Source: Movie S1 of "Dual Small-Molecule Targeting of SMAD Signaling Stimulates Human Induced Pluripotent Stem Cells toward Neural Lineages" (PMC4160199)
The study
The authors reprogram human dermal fibroblasts into iPSCs with retroviruses carrying OCT4, SOX2, KLF4 and C-MYC, characterise one clone (HDF-iPSC1), and test its differentiation, including towards neural lineages with Noggin and SB431542.

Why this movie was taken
It is part of the in vitro test of pluripotency, not the neural protocol. HDF-iPSC1 colonies were lifted with Dispase and kept for a week in suspension as embryoid bodies, in hESC medium without bFGF. They were then seeded on gelatin-coated dishes and cultured for another 3 weeks in the same medium, to differentiate spontaneously. The movie shows live cells from such a culture in a single panel. It appears to be transmitted light (probably phase contrast); no fluorescent marker is mentioned. The day of filming, frame interval, playback speed and scale are not stated, and no clock or scale bar is visible in the frames supplied. About half of the 808 frames are duplicates.

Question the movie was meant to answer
What do the cells of the differentiated culture look like and do over time, and does their behaviour point to any specialised cell type?

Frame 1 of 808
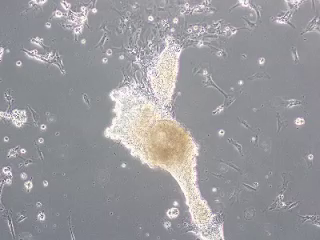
These cells descend from iPSCs that have lost the conditions sustaining pluripotency. Without bFGF, and packed into embryoid bodies, iPSCs generally leave the OCT4/SOX2/NANOG state and exchange local WNT, BMP and Nodal signals that direct them towards the three germ layers. Once an embryoid body settles on gelatin, its outer cells attach and migrate out while its core stays multilayered, so neighbouring cells can take on different fates.

Here one attached aggregate has a dense, rounded core, too thick for light to pass easily, which continues into a thinner multilayered sheet and two tapered arms. The smooth, concave edges of the lower arm suggest tissue under tension between anchored ends, probably through actomyosin pulling on cell junctions and matrix. Around it, spread spindle-shaped and stellate cells look mesenchymal or fibroblast-like, though shape alone cannot assign lineage. The small, round, refractile cells are probably loosely attached, dividing or dying.

A single frame shows structure, not function. The movie can test whether any cells do something specialised: in other embryoid body cultures, cardiomyocytes reveal themselves by spontaneous rhythmic contraction, whereas migrating cells reshape slowly and without rhythm. Nothing yet identifies a specialised type.

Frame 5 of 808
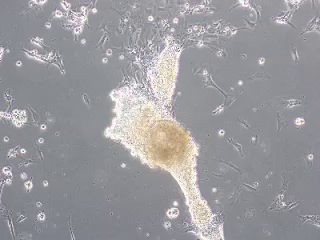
The aggregate holds its shape over this short interval: the dense core, the thinner sheet and both arms keep their outlines, and the surrounding spindle-shaped cells stay in place. Any differences are too small to call movement. The tissue therefore shows no net shortening between these moments, which fits a stable balance between cell-generated tension and adhesion to the gelatin, although a still outline cannot measure force.

This does not argue against a contractile cell type. Only a few frames have passed, some of them probably duplicates, and the frame interval is unknown. Cardiomyocytes relax between beats as calcium is cleared from the cytosol, so beating tissue could look just as still here. Non-contractile tissue would look the same, so the question stays open. These frames do provide a resting shape against which any later shortening and recoil can be judged.

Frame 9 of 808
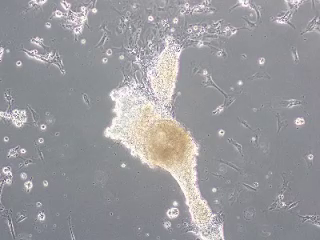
The aggregate is still at rest. Its core, thinner sheet and both arms hold their positions through the current frame, and the surrounding spindle-shaped cells stay in place. The core's inner texture looks a little crisper than before, but its position has not changed beyond what the compressed video can resolve, so this is not a contraction. The thin sheet's free margin may have crept inward by a barely detectable amount.

A quiet spell of this length suits two very different tissues. In cardiomyocytes between beats, cytosolic calcium is low, troponin and tropomyosin keep myosin off sarcomeric actin, and membrane potential drifts slowly towards threshold, none of which would be visible here. Tissue held only by non-muscle actomyosin would also look still, perhaps with a slow creep. Nothing has shortened or recoiled, so there is no beat or rhythm yet and no cell type can be assigned.

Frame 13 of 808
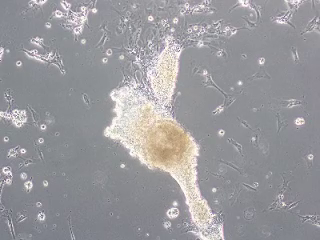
The thick tissue of the aggregate now begins to deform, abruptly and after a clear rest. The core and the margin beside it shift toward the open dish in one step, while the opposite margin bulges slightly the other way, so the thick region widens. The lower arm is drawn a little toward the core at the same time. The far tip of the sheet and the upper arm have hardly moved inward yet. Distant spindle-shaped cells stay put, so the dish has not moved, while one small round cell near the margin is nudged outward, probably through fluid or matrix.

Widening in one direction while the arm is pulled in along the other is what a nearly incompressible tissue does when cells inside it shorten. Such a sudden, coordinated change is hard to explain by migration or slow actomyosin remodelling. It fits many coupled cells shortening together, as cardiomyocytes do when excitation spreads through gap junctions and releases calcium. Passive tissue could be carried along, so the active cells cannot be located. Without recoil or repetition, cardiomyocytes remain only a leading possibility.

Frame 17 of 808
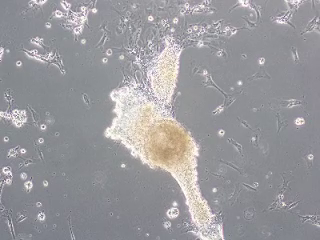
The thick tissue reaches its fullest contraction and then recoils. Between these moments the core swings further, the sheet is pulled toward the core and the end of the lower arm is drawn toward it from the opposite side; the upper arm shifts slightly too. By the current frame the core and its margin have made most of the return. The sheet tip and upper arm lag, still partly displaced. The small round cell moves back toward the aggregate, so its earlier nudge was probably passive. Distant spindle-shaped cells stay in place.

Because sheet and arm converge on the thick region, the outward stroke is best read as shortening and the return as relaxation. This out-and-back excursion within a few frames favours a twitch over one-way creep or migration. If these are cardiomyocytes, relaxation would come as SERCA and sodium–calcium exchange clear cytosolic calcium, cross-bridges detach, and stretched titin, matrix and anchored neighbours restore shape. One cycle is not a rhythm, and other muscle can also twitch, so repetition is the next test.

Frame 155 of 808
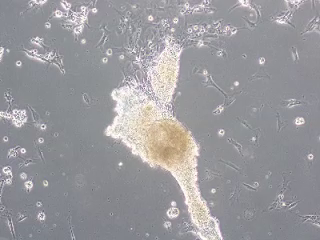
The aggregate is beating rhythmically, so it meets the repetition test. Ten twitches have occurred by now, one about every 15 to 16 frames, each with the same short excursion and longer rest. In the latest, the core and its margin shift toward the open dish by about 4% of the core's width, sheet and lower arm are pulled in, and the tissue is mostly back by the current frame.

Regular, coordinated beating with no obvious stimulus points strongly to cardiomyocytes. In immature iPSC-derived cardiomyocytes, pacemaker current and weak stabilising potassium current permit spontaneous firing (PMC6990378), which gap junctions spread.

The resting tissue has also remodelled. The far end of the lower arm, steady before the first twitch, has pulled in on one side and become narrower and smoother. The sheet's free margin has crept inward by rather more than half a beat's excursion, and the core has shifted slightly toward the upper arm. Adhesions may be yielding to beating or to steady non-muscle tension. Motion alone cannot exclude other muscle; sarcomeric troponin T staining or calcium imaging would test this.

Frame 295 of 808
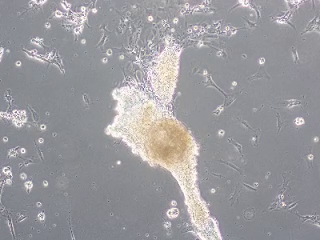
The aggregate keeps beating in the same pattern, with nine more twitches at the same interval and about the same size. In the latest, the core and its margin shift outward together, nudging the nearby round cell, while the end of the lower arm is pulled toward the core and the sheet follows. All are largely back by the current frame. The core sits further from the open dish than in the previous frame. Both frames catch late recovery, so most of this difference is slow creep of the resting position and not beat phase. The sheet's free margin has also drawn further inward.

The unchanged route and return imply that the same coupled tissue is excited each time, probably from a dominant pacemaker site, with calcium entry matched by extrusion and reuptake. Neither calcium nor the site is visible. The slow retraction suggests a second, steady tension beneath the twitch, perhaps from non-muscle myosin.

The surrounding spindle-shaped cells neither twitch nor visibly migrate. Contractility therefore seems confined to the aggregate, and only loose round cells drift. Cardiomyocytes remain the best-supported identity, still without marker proof.

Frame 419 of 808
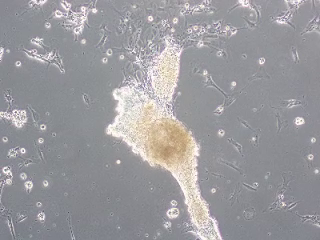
The aggregate goes on beating, with eight more twitches of undiminished size, so there is no sign of fatigue. In the latest cycle the core rests, then shifts toward the open dish with the nearby margin, its pale patch blurring and the adjacent round cell nudged outward. The current frame catches relaxation under way: the core has made more than half of its return, while the end of the lower arm and the margin opposite the open dish lag. Either excitation reaches those parts later, or soft tissue there is pulled and released with a delay.

Sustaining this probably requires steady ATP supply for cross-bridge cycling, SERCA and ion pumps, so enough healthy contractile cells must lie somewhere in the aggregate, in the core or in the sheet and arm joined to it. The resting sheet margin has crept a little further inward. Spindle-shaped cells are unchanged, while loose round cells drift and one enters from outside the field, which also argues against a replayed clip. The pattern still favours cardiomyocytes, probably from mesoderm formed in the embryoid body. Without a known playback speed, I cannot give a beat rate or use twitch speed to exclude smooth muscle.

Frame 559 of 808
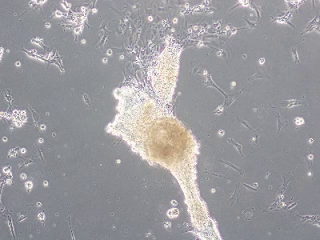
The aggregate still beats at the same interval and strength, and the current frame catches the next twitch just starting. Eight further contractions are complete. After a full rest, the core and its margin have now begun to shift toward the open dish, while the end of the lower arm and the upper arm have scarcely moved. The same thing is seen in other cycles caught this early, so the visible contraction begins at the core and its free margin and reaches the arms later. An excitation wave from a pacemaker near that margin would do this, although elastic delay in tissue being pulled could look similar.

Each beat relaxes before the next, which argues against lasting contracture. It suggests that calcium is still cleared well enough for cross-bridges to detach, while elastic matrix and anchored margins reset the tissue. The shape it returns to is not fixed, however: the resting sheet margin and core have crept further from the open dish, more slowly than at first.

The spindle-shaped cells remain in place and do not twitch; only loose round cells have drifted. Spontaneously active cardiomyocytes remain the best explanation, but nothing new here excludes other muscle.

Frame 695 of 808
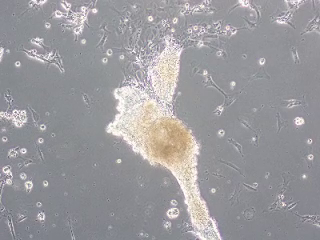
The aggregate is still producing full-sized, reversible twitches, nine more since the last note, so contraction has not weakened. In the latest cycle the core and the margin facing the open dish shift outward as before, the opposite margin bulges, and the end of the lower arm is drawn toward the core by nearly as much as the core itself moves. The upper arm shifts less and later. By the current frame the tissue has made most of its return, leaving the pale patch slightly less crisp. Excitation and relaxation therefore remain well matched over many cycles.

Contractile cells could lie in the core, in the adjoining sheet or beneath the core, or in the lower arm, with the rest carried passively. In other thick embryoid bodies, limited oxygen diffusion often favours survival of the outer layers, so a peripheral source is plausible.

The resting sheet margin continues to creep inward, now slowly. The spindle-shaped cells remain still; only a few loose, partly out-of-focus round cells have moved. Cardiomyocytes remain the leading identity. If confirmed, they would demonstrate a mesodermal derivative, but not all three germ layers.

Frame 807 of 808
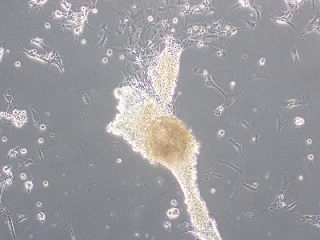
The aggregate is at rest between beats as the movie ends. Six more twitches have followed at nearly the same interval, and the last was as large as any: core and margin shifted toward the open dish, sheet and lower arm were pulled in, and all recovered well before the current frame. The core now lies slightly nearer the upper arm, further from the open dish, than in the previous frame. That frame still held the end of a relaxation, and the resting position has crept a little more, so its rounder edge reflects rest and not a weak contraction.

Across about fifty beats the excursion has not declined, which argues against exhaustion or calcium overload. The interval may have lengthened a little, as pacemaking in cooling tissue would, but temperature is unknown.

The spindle-shaped cells stay in place and only loose round cells drift, so the contractile behaviour remains local. Taken together, the regular, coordinated and reversible beating supports spontaneously active cardiomyocytes, a mesodermal fate. Sarcomeric troponin T staining and calcium imaging are still needed to confirm that identity and locate the driving cells.

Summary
After losing bFGF and forming embryoid bodies, iPSC descendants made a thick, attached aggregate surrounded by mesenchymal-looking cells. This aggregate beats without obvious stimulus. It rests in frames 1–11, contracts from 13, peaks near 15 and is mostly back by 17. Fifty such twitches follow one another to frame 793, about 16 frames apart, and none is missed. Each moves the core by about 4% of its width, with no decline in size. Frame 559 catches an onset, 155, 295, 419 and 695 catch relaxation, and 807 is rest.

In cardiomyocytes, excitation spreads through gap junctions and releases calcium, letting myosin pull on sarcomeric actin; calcium removal and elastic tissue reset the shape. None of these molecules is visible here.

A slow change accompanies the twitching. The thin sheet's free margin draws inward by about 8% of the core's width over the movie, fastest at first, and the core shifts toward the upper arm. The far end of the lower arm holds until the first twitch, then narrows, mostly by frame 155. Frame labels cannot be converted into seconds.

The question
The movie answers largely, but not with proof. It shows a multilayered aggregate of contractile tissue, spindle-shaped and stellate cells that neither move nor twitch, and loose, drifting round cells. Sheet and lower arm converge on the thick region in each beat, so the outward swing of the core is contraction. Regular, coordinated, reversible and spontaneous beating points most strongly to cardiomyocytes, a mesodermal derivative. Other muscle is not excluded: chick gut organoids of smooth muscle and interstitial cells contract periodically (PMC12373395), and human skeletal myotubes contract spontaneously after bFGF withdrawal (PMC4672046). The unknown playback speed prevents a true beat rate. Ectoderm and endoderm are not tested.

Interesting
1. Slow retraction runs beneath the beating (rest frames 1–807). Single cardiomyocytes combine fast cardiac with slow non-muscle myosin contractions (PMC5807060), and the same pair may act here, or adhesions may simply yield. I am sure of the retraction, not its cause. Track the resting margins with nifedipine, which should stop beating by blocking L-type calcium entry, then with blebbistatin, which inhibits various myosin II isoforms (PMC4886532).

2. The beat starts at the core and its free margin; the sheet tip and lower-arm end follow, and the upper arm moves last and about a third as far (for example frames 559–563). Relaxation tends to follow the same order. This may be a spreading excitation wave or elastic delay. I am fairly sure of the order, not of the source. Calcium or voltage imaging, then troponin T staining of the same aggregate, would separate these.

3. The beat interval lengthens from about 15.4 to 16.5 frames, while beat size holds. Cooling of the dish outside the incubator, which slows pacemaking, is one guess. Confidence is moderate, since sampling is coarse and the recording may not be evenly timed. Filming with timestamps at a fixed 37 °C would test it.

